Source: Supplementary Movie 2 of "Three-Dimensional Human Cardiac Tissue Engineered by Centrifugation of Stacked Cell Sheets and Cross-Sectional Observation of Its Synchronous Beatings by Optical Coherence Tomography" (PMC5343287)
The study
The authors grow cardiac cells from human iPS cells (line 201B7; about 80% of cells positive for cardiac proteins) as sheets on temperature-responsive dishes, detach them by cooling, lay them on a polystyrene dish, spin them gently to speed attachment, and view them by optical coherence tomography (OCT), a label-free near-infrared method.

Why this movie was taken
It covers a single sheet under two conditions, just after transfer to the dish (medium removed) and just after centrifugation (23 ×g, 3 min). The view is a vertical cross-section; labels in the first frame mark the single-layer sheet, the culture surface below it, and a field 4.9 mm wide and 3.6 mm high. Grey is OCT signal. Green is a computed overlay, not a dye: it marks regions where OCT signals 0.09 s apart correlate below a set level, scored as beating. Recorded at 35 frames/s with the IVS-2000 system, shown at real-time speed; no clock is visible in the two frames seen. The exact frame where the condition changes is not known.

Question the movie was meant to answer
How does the sheet sit on the culture surface, and where and when is motion scored as beating, in each condition?

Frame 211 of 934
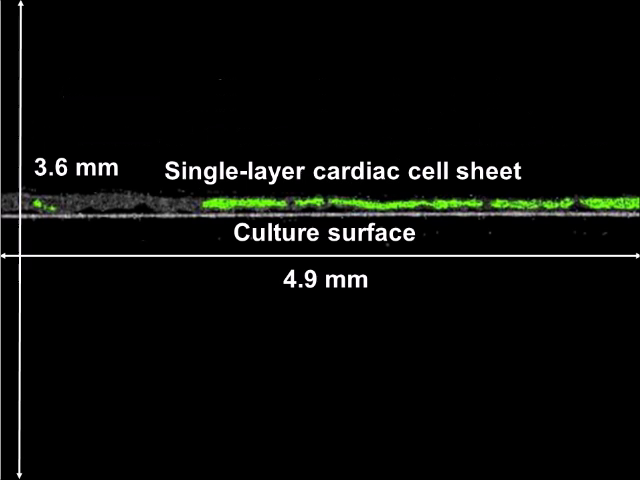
This sheet is a living film of human iPS-derived cardiac cells, mostly cardiomyocytes, with other cell types probably mixed in. In cardiac tissue generally, action potentials spread through gap junctions, calcium enters the cytosol and sarcomeres shorten, while adherens junctions and desmosomes pass the pull from cell to cell. Cooling releases such a sheet with its junctions and basal matrix largely intact, so it can beat before re-anchoring. The experiment asks how closely the sheet rests on polystyrene, and how it moves, before and after a gentle spin presses it down.

Here the sheet is incompletely seated: its slightly wavy underside is separated from the culture surface by a thin dark gap over much of its length, probably trapped medium. This fits the state just after transfer, though the frame does not name the condition. Roughly the right two-thirds is scored as beating almost continuously, as expected if coupled cells contract nearly together. The left third is nearly unscored apart from a small patch, although tissue is clearly present. It may be quiescent, less rich in cardiomyocytes, locally held, or in another phase of the beat. The overlay reports displacement, so cells carried passively by contracting neighbours would also score; one frame cannot separate these.

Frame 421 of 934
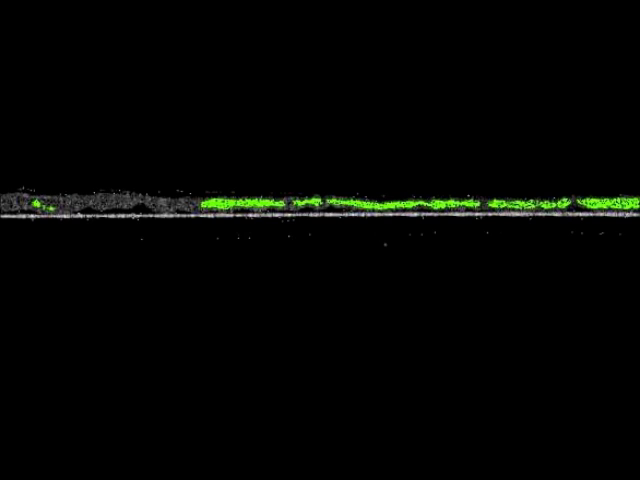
The sheet shows no new behaviour here: its contour, the dark gap beneath it and even the fine pattern of scored motion are identical to the previous state. A spontaneously beating sheet should relax between contractions, so motion scoring ought to come and go. An exact repeat throughout a nominal 6 s therefore means one held image rather than sustained contraction, and it gives no beat rate or evidence of stable seating.

That weakens any reading of the unscored third as persistently quiescent tissue. Its border with the scored region is abrupt and runs straight through the sheet's depth. If the OCT beam sweeps sideways, a near-synchronous contraction starting mid-sweep could leave such an edge. In other control human iPS-cardiomyocyte monolayers, paced excitation travelled at about 9–11 cm/s (PMC7844414), which would cross 4.9 mm in roughly 45–55 ms, so an advancing activation front is also possible. A fixed difference in contractility remains possible until this region is seen in another phase.

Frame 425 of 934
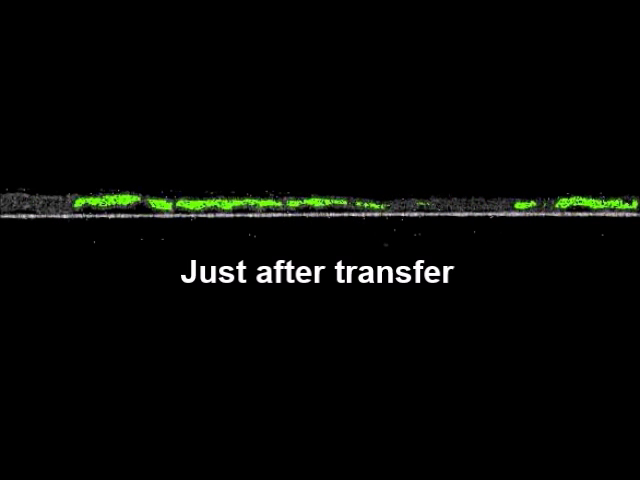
The tissue that had looked inactive can move. Scored motion has spread about 1 mm into the previously unscored third, leaving only its outermost strip of about half a millimetre unscored, while a stretch about 1 mm long on the far side has largely stopped scoring. Neighbouring regions are therefore in different phases of motion, and permanent quiescence can be dropped for most of that third, though passive pulling by contracting neighbours still counts as motion. The newly unscored stretch may have relaxed or be near a turning point, where displacement over 0.09 s is small.

The border advances in steps of about 0.4 and then 0.55 mm per 0.06 s, so at just under 1 cm/s. That is some ten times slower than paced excitation in other human iPS-cardiomyocyte monolayers (PMC7844414) and does not fit a single mid-sweep onset. Either excitation is unusually slow here, or the mechanical response spreads more slowly than the electrical one.

The caption now confirms the state just after transfer. The dark gap persists beneath much of the sheet, so motion changes without visible reseating.

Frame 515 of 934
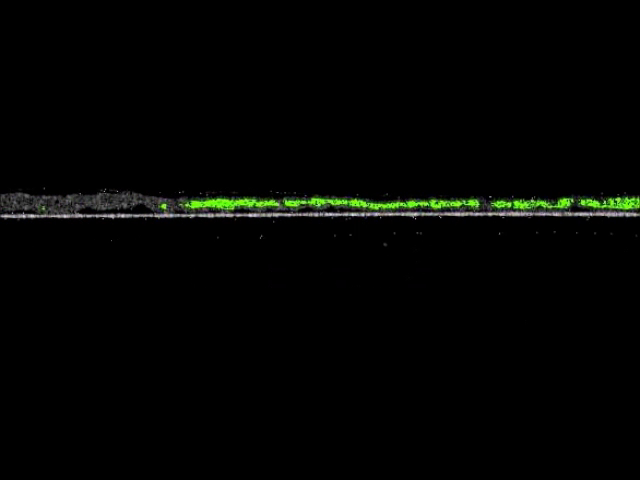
The sheet beats rhythmically, and each beat sweeps along it. Motion starts about three-quarters of the way along the section, away from the arched pockets, and spreads in both directions: it reaches the nearer end in about 0.3 s and the far end over the pockets in nearly 0.6 s. Rest follows the same route, so the left third is simply the last tissue to move and the last to fall still. Its earlier silence was a phase, and every part of the section scores in turn.

The whole pattern repeats about every 0.67 s, or 89 beats per minute, and the same site leads each time. At most places a beat contains two bursts of motion about 0.24 s apart, followed by about 0.2 s of rest; these are probably shortening and relengthening, with a turning point between.

The sweep's apparent speed, roughly 0.4–0.7 cm/s, is far below usual excitation. In rat sheets, OCT workers read such travelling motion as transmitted action potentials (PMC5668641). In human iPS-cardiomyocyte sheets, however, contraction need not start in the order of excitation (PMC7511828), so conduction is not measured here.

Arched dark pockets still separate parts of the left underside from the dish. The caption has gone, but the unchanged contour suggests the sheet has not yet been spun.

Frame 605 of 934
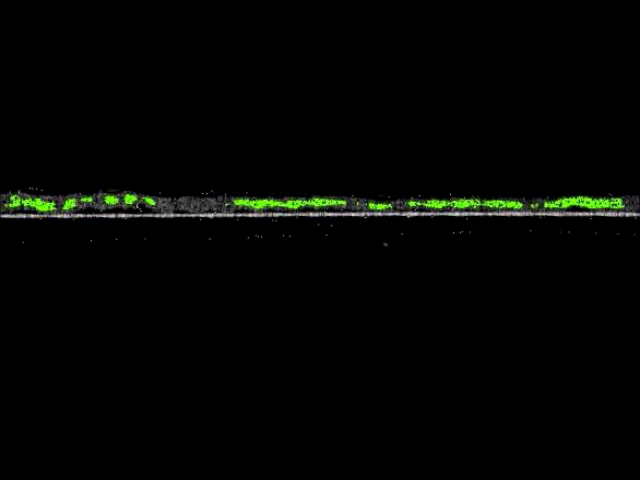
The sheet keeps its rhythm of about 0.67 s per beat, and the same site, away from the arched pockets, still leads. Each rest spreads from there toward both ends as a moving band, with the next beat's motion following behind it. At this instant a still band about 0.6 mm wide lies between moving regions on both sides: the rest is still travelling toward the pocketed end, where the last beat is finishing, while the tissue behind has already begun another.

That band moved moments earlier, so it is not non-contractile scar or dead tissue. It crosses the sheet over many successive images, and it travels in opposite directions on either side of its origin, which a beam sweeping sideways within one image would not produce.

Beat-to-beat intervals vary by no more than the sampling step of about 0.06 s, and scored motion averages a steady 61–64% of the sheet's length in each beat. Contraction is therefore regular rather than weakening.

Tissue over the dark arches still moves, so continuous underlying contact is not needed for motion there. The unchanged contour gives no sign of reseating.

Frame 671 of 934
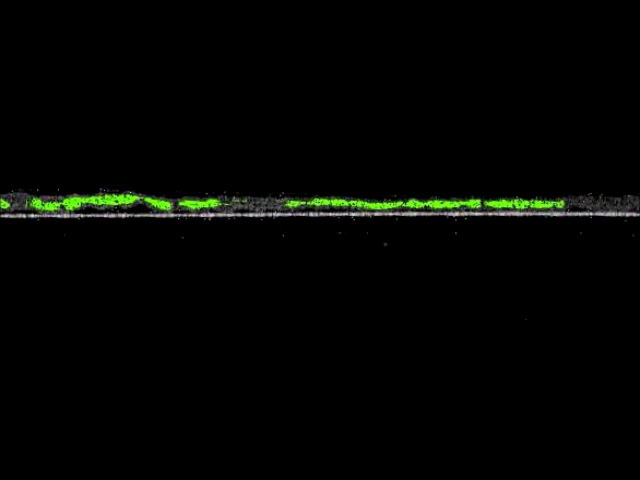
The sheet keeps beating at the same pace, about 0.67 s per beat or 89 per minute, with no detectable irregularity. Over the roughly ten beats seen in this state, motion and then rest have started at the same site each time and spread to both ends with the same delays. A stable leading site fits either a local pacemaker or the place where a wave from outside this section arrives first; one cross-section cannot tell which.

The inner still band now lies farther from the arched pockets than at the previous note, and the opposite end has gone quiet, because this image catches an earlier moment of the sweep. It is not a slow drift of the resting tissue from beat to beat.

The outer strip over the pockets falls silent and moves again, as does every other part of the section, so no region is fixed as non-beating. The arched pockets, up to about 75 µm deep, persist unchanged while that tissue moves. Beating alone has not pressed the sheet closer to the dish in these seven seconds.

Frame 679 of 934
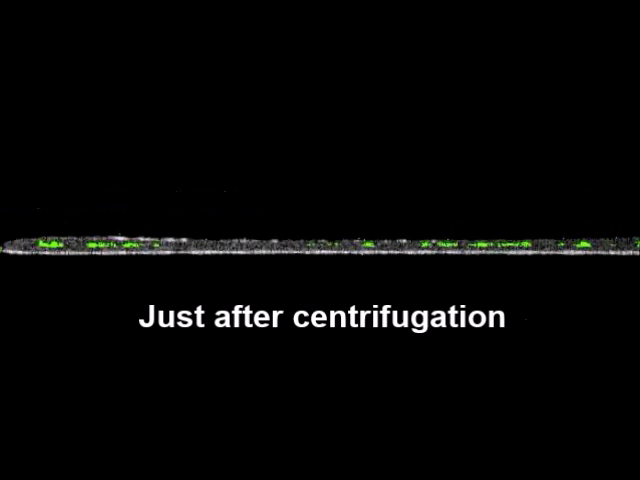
The sheet now lies flush on the dish: the caption marks the state just after centrifugation, and the dark gap and arched pockets are gone, leaving a nearly flat underside against the surface. The movie cuts past the spin itself. Pressing at 23 ×g probably squeezed out trapped medium and brought basal matrix against polystyrene. Three minutes would allow close contact and early, weak adhesion rather than mature focal adhesions, and a film of liquid too thin for OCT to resolve could remain.

Scored motion persists at both ends, so some tissue still moves after spinning. It is now confined to short, scattered patches mainly at mid-depth, with a long unscored stretch between. Contact may restrain the basal cells, or this may be a turning point in the beat; one frame cannot show weakened contraction. A tapered sheet edge has entered the view, so the section has shifted and regions cannot be matched one to one.

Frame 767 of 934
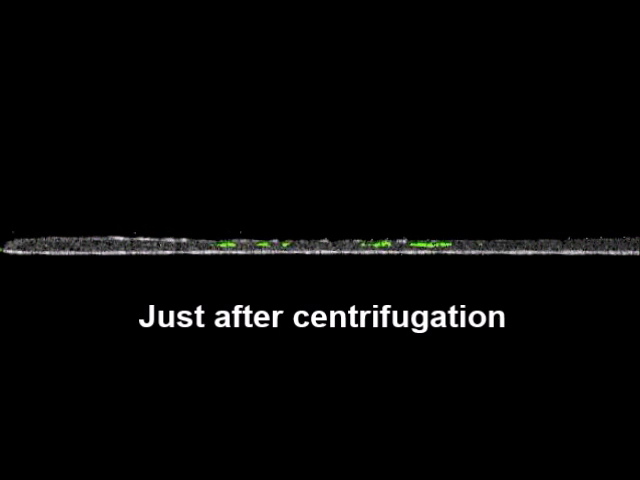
The sheet goes on beating after being pressed onto the dish, so this gentle spin did not abolish excitation or contraction. It now beats about every 0.60 s, or 100 per minute, some 12% faster than before the spin. Warming, stretch or handling could speed pacemaking, but the movie cannot say which. Each beat still shows two bursts of motion about 0.2 s apart, then a rest.

Motion starts near the end away from the tapered edge and sweeps toward that edge in about 0.7 s, slightly longer than one beat. A new beat therefore begins before the last has reached the margin. The long stretch between is not just in another phase: it moves only in small separate patches, some parts never score, and the strip at the very tip stays still. These places may be better attached, thinner in muscle, or moving too little to score.

Scored motion covers about 29% of the length on average, against about 62% before, and forms a band only about 30 µm thick near mid-depth. Basal cells are probably restrained by rigid polystyrene, although the dish's strong static reflection could mask small movements. The underside stays flush throughout about 2.5 s, so beating does not visibly lift the sheet.

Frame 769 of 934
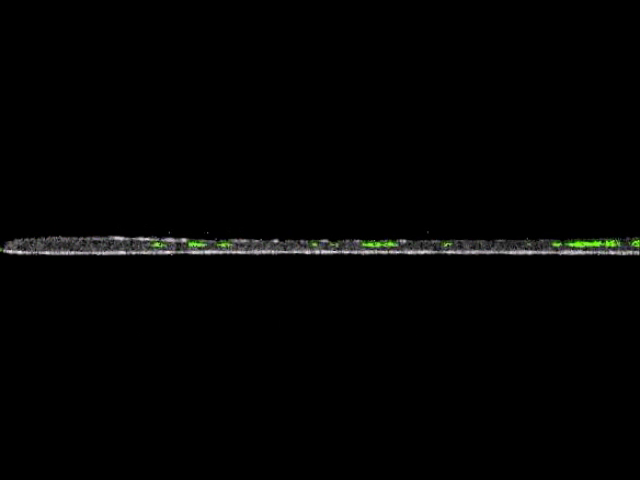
The sheet is starting its next beat while the last one is still travelling. Within about 0.06 s the end away from the tapered edge, silent a moment ago, begins moving over roughly 0.6 mm. Meanwhile, patches in the middle give way to new ones up to a few tenths of a millimetre nearer the tapered edge; these belong to the earlier beat, which has not yet reached the margin.

Motion therefore appears in two places at once because two successive beats share the field, not because separate regions beat independently. A sweep of roughly 0.6 cm/s and a beat every 0.60 s put successive fronts nearly 4 mm apart, less than the 4.9 mm section. The order of motion can thus be read here, although the order of electrical activation cannot.

The underside remains flush. However, scored motion also leaves a still rim along the upper surface, so basal restraint alone, which I favoured earlier, cannot explain the thin middle band; bright, stable reflections at both boundaries may keep correlation high and hide motion there.

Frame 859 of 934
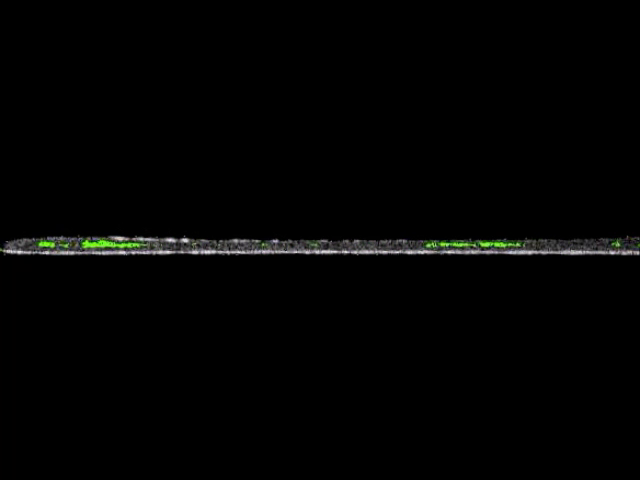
Spontaneous beating continues across the settled sheet at a steady 0.60 s, with every interval equal within the sampling step of about 0.06 s. Each beat again starts near the end away from the tapered edge and travels to that edge, as two bursts of motion followed by a rest. The patches lie closer to the edge at some moments only because those images catch a later part of the sweep; the places that move stay the same from beat to beat.

Tissue about 0.3 mm from the tapered tip moves late in each beat, so the sheet's margin also contracts or is pulled by contracting neighbours. The middle stretch moves only in small patches and less often than just after the spin, so scored motion has slipped to about 25% of the length.

At the end where beats begin, scored motion sometimes approaches the upper surface while the underside stays unscored. The still upper rim I described is therefore not universal, which partly restores basal restraint as an explanation, though the dish's reflection could still mask motion there. The underside stays flush, with no visible lifting.

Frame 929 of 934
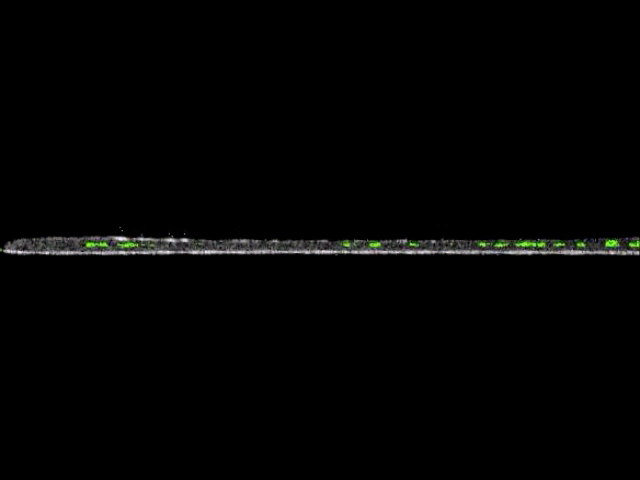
The settled sheet keeps beating at about 100 per minute to the end, without a missed, early or late beat that these images can resolve. The end away from the tapered margin rests and moves on schedule, and each beat still travels from there to the margin. The broken row of patches over its last 1.2 mm is its ordinary second burst, probably relengthening, as motion near the margin also continues.

What does change is how much tissue scores. Motion averaged about 30% of the length in the first beat after the spin and about 22% now, with losses in the middle stretch and near the margin larger in proportion than at the end that leads. The rhythm has not slowed, so the cells are still being excited; their movement may be shrinking as contact tightens, or as contraction weakens in a sheet without medium. Slow settling that merely raises signal correlation is another possibility.

At its strongest, motion at the leading end extends above mid-depth, while the underside remains unscored and flush. This again fits basal restraint, but the dish's reflection prevents proof. The contact gained after the spin has withstood every beat seen here.

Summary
The sheet is a living film of human iPS-derived cardiac cells. In such tissue, gap junctions spread excitation and cell–cell junctions transmit the pull of shortening sarcomeres. Just after transfer (one held image from about 6 to 12 s, then real-time motion), the sheet rests unevenly on the dish, with dark, probably fluid-filled pockets up to about 75 µm deep beneath it. From 12.1 to 19.2 s it beats regularly about every 0.67 s (89 per minute). In each beat, motion starts at one site about three-quarters of the way along the section and spreads to both ends, taking up to about 0.6 s. Rest follows the same route, and no region stays still.

After a cut, at 19.4 s, the spun sheet lies flush on the dish. Pressing probably expelled medium and brought basal matrix against polystyrene. Beating continues regularly to 26.5 s about every 0.60 s (100 per minute), sweeping from one end toward the tapered margin. Scored motion is now in thin, scattered patches, and the underside stays seated.

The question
The movie largely answers it. Seating is clear: just after transfer, a dark gap underlies about three-quarters of the sheet (frames 211, 515, 671), whereas after the spin its underside is flush at OCT resolution (679–929). Adhesion strength is not measured. Other cell sheets left to settle without a spin needed up to about 30 min to lose such gaps (PMC5668641).

Motion is scored in both conditions. Before the spin, it covers 48–79% of the sheet's length at any moment, 62% on average. Afterwards, it covers 7–42%, 26% on average, in a band about 30 µm thick near mid-depth. It is most frequent near the end where beats begin, sparse in the middle and absent at the tapered tip. In each beat, most moving places show two bursts, probably shortening and relengthening, then a rest. The order of motion is clear, but the order of excitation is not recorded. The section shifted, and the overlay scores decorrelation rather than force, so weakened contraction is not shown.

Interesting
1. Scored motion shrinks after seating, then declines further, from about 30% to 22% of the length over some 7 s, although the beat does not slow. Tightening contact may restrain cells, but weakening contraction, injury, a different section or the dish's reflection could contribute. I am confident of the reduction and unsure of its cause. Tracking one marked section before and after spinning, with calcium imaging and traction force on a soft gel, would separate these.

2. Motion sweeps along the sheet at only about 0.4–0.7 cm/s, against about 9–11 cm/s for paced excitation in other human iPS-cardiomyocyte monolayers (PMC7844414). The sweep lasts many images and runs both ways from its origin before the spin, so a sideways-scanning beam does not explain it. Conduction may be unusually slow, perhaps even circulating, or the mechanical response may lag excitation by different amounts along the sheet. Simultaneous voltage mapping and OCT would decide.

3. The sheet beats about 12% faster after the spin. Temperature, stretch, handling or a different pacemaker could be responsible; with one sheet, my confidence in any cause is low. Unspun sheets followed for the same time at fixed temperature would test it.

